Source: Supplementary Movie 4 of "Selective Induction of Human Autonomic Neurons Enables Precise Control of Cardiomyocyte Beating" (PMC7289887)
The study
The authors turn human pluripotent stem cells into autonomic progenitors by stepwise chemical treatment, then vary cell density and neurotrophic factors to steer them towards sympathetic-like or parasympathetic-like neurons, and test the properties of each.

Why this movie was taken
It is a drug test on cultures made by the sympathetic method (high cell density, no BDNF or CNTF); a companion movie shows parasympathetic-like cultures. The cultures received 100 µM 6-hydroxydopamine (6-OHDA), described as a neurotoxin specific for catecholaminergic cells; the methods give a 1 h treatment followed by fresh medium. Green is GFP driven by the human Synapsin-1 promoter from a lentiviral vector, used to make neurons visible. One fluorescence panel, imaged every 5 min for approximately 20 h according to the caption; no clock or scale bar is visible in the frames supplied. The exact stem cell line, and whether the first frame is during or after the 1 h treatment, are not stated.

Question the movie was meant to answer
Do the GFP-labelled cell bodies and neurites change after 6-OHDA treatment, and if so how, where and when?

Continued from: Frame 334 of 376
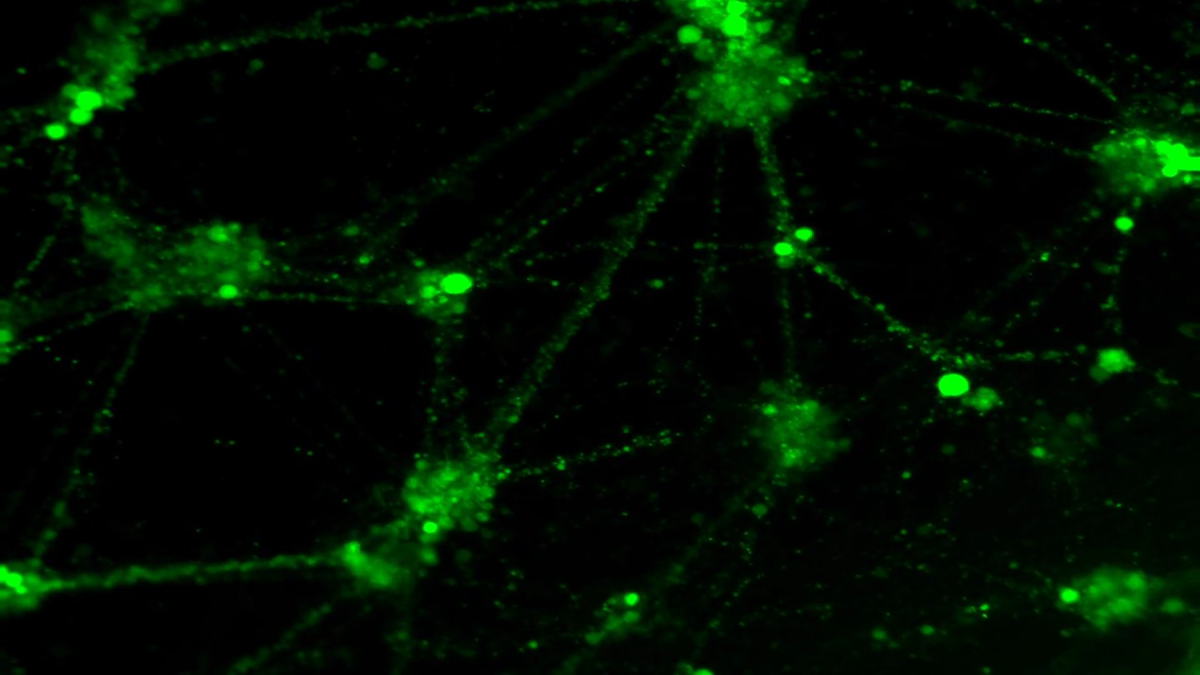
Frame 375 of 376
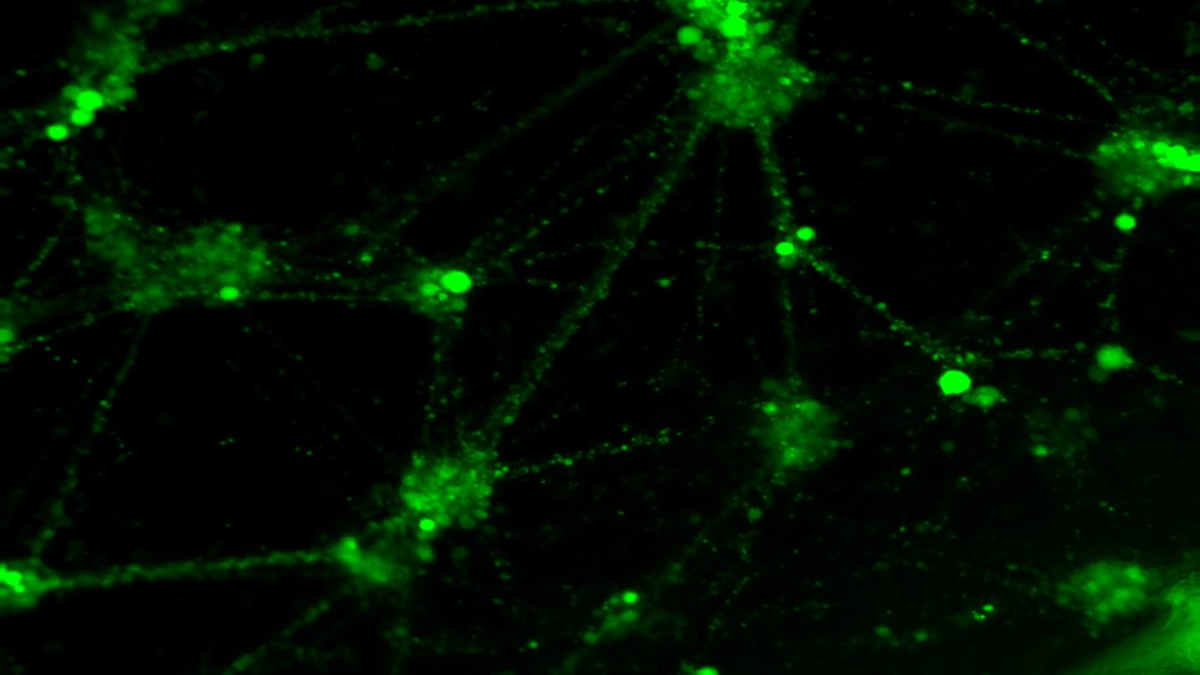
Neuronal loss continues to the end of the movie, in three clusters within about an hour. First a bright cell in the loose left-hand cluster vanishes. Nearly an hour later the compact bright body at the edge of the lower-right cluster goes, 1.5 hours into the interval, and a rounded body in the right-edge cluster goes 5 minutes after that. Each disappears in a single 5-minute step while its dimmer neighbours stay, so each probably leaked its GFP or detached; no clear ghost helps decide. The broad, blurred glow spreading in beside the lower-right cluster is probably a loosened sheet or aggregate above the focal plane, not new Synapsin-1-driven expression.

The soma below the right-hand junction remains round and full, both junction remnants persist, and the neurite swelling below the right-edge cluster is still enlarging, so many hours of injury have still not emptied every body. The main cables end granular but anchored. The cable running right from the junction keeps dimming, losing about 15% of its GFP in this interval, so its axons are probably still failing one by one or leaking slowly.

Overall, neurites bead and fragment first, and some somata fail abruptly hours later. This fits 6-OHDA toxicity. Parasympathetic-like neurons given the same dose keep smooth cables for as long, which points to a difference between the cultures, but without an untreated control or a catecholaminergic marker here, neither the cause nor catecholaminergic selectivity is proven.

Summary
These human neurons form ganglion-like clusters joined by neurite cables. Synapsin-1-driven GFP reports neuronal shape and retained cytoplasm. 6-OHDA enters catecholaminergic cells by their transmitter transporters, then causes oxidative and mitochondrial damage; it also oxidises outside cells and can injure non-dopaminergic axons without uptake (PMC4016665). The file repeats about one frame in three, so its 250 distinct images at 5 min span 20.8 h, in agreement with the caption. Times below run from the first frame.

At first, the neurites are mostly smooth and the somata bright, with no visible collapse by frame 3 (5 min). Beads appear within the first hour, and by frame 50 (2.7 h) beading is widespread and some somata round up. By frame 98 (5.3 h), thin neurites break into dotted rows in place. The first bright soma empties at 6.3 h in the lower-central cluster, and the lone neuron beside that cluster follows at 8.0 h (frame 146), probably through membrane failure. Other somata then disappear singly, including the main body at the cable junction at 15.0 h (before frame 287) and a large soma in the right-edge cluster at 18.1 h (before frame 334). Three more go between 19.0 and 20.0 h. Most empty in one 5-minute step and all within about 10 minutes. At the end (20.8 h), granular, dimmer cables still link many clusters, and some rounded somata retain GFP.

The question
Yes, both change, and the movie answers the descriptive question clearly for this field. Neurites change first: beading spreads along cables and thin processes from the first hour, and thin neurites are dotted by frame 98. The punctate share of thin labelled structures rises from 6% to 9% by 2.7 h and 14% at the end. Somata round up by frame 50, and twelve bright ones lose GFP abruptly between 6.3 and 20.0 h; a few others dim slowly instead. Loss is scattered across clusters and isolated cells, staggered and incomplete by frame 375.

The movie only partly answers whether 6-OHDA caused this. The pattern fits toxicity. In the companion parasympathetic-like culture, given the same dose and imaged every 5 min for 21.8 h, neurites stay smooth (punctate share 2–3% throughout) and no bright soma is seen to empty, although losses inside its dense, very bright clusters would be hidden. That makes phototoxicity or medium change alone less likely and suggests that the two cultures differ in vulnerability. It is one field each, with no untreated control, catecholaminergic marker or viability dye, and density and neurotrophic factors differ too, so catecholaminergic selectivity is not proven.

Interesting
First, neurite pieces outlast their somata. Dots on the lone neuron's path persist for over 12 h after it empties, and below the right-edge cluster a beaded stretch gathers into one round body at about 14.5–15 h that enlarges to the end. They may be sealed fragments resembling Wallerian degeneration, or axons of other neurons. I am confident they persist, but unsure of their origin. Sparse two-colour labelling and photobleaching would test continuity. In injured mouse sympathetic axons, SARM1 loss spares spheroid formation but protects against the later breakdown (PMC7508847); SARM1 loss or calpain inhibition here would show whether the same two steps apply.

Second, the soma below the right-hand cable junction rounds early yet stays bright to the end, while neighbours fail. It could be a slow-dying cell, a survivor, or a dead cell that kept its GFP. The difference in timing is clear; its cause is a guess. Membrane-exclusion and mitochondrial dyes, followed by tyrosine hydroxylase and NET staining of the tracked cells, would help.

Third, cables remain straight after turning granular and after the junction soma fails, even though the cable running right from the junction loses about 40% of its GFP, mostly after 8 h. Unlabelled cells, resistant axons or matrix may hold them; phase contrast in another movie of the study shows many unlabelled cells among the GFP neurons of a younger culture. Anchorage is clear, its basis unknown. Tubulin and glial staining, laser cutting and calcium imaging would test structure, tension and conduction.

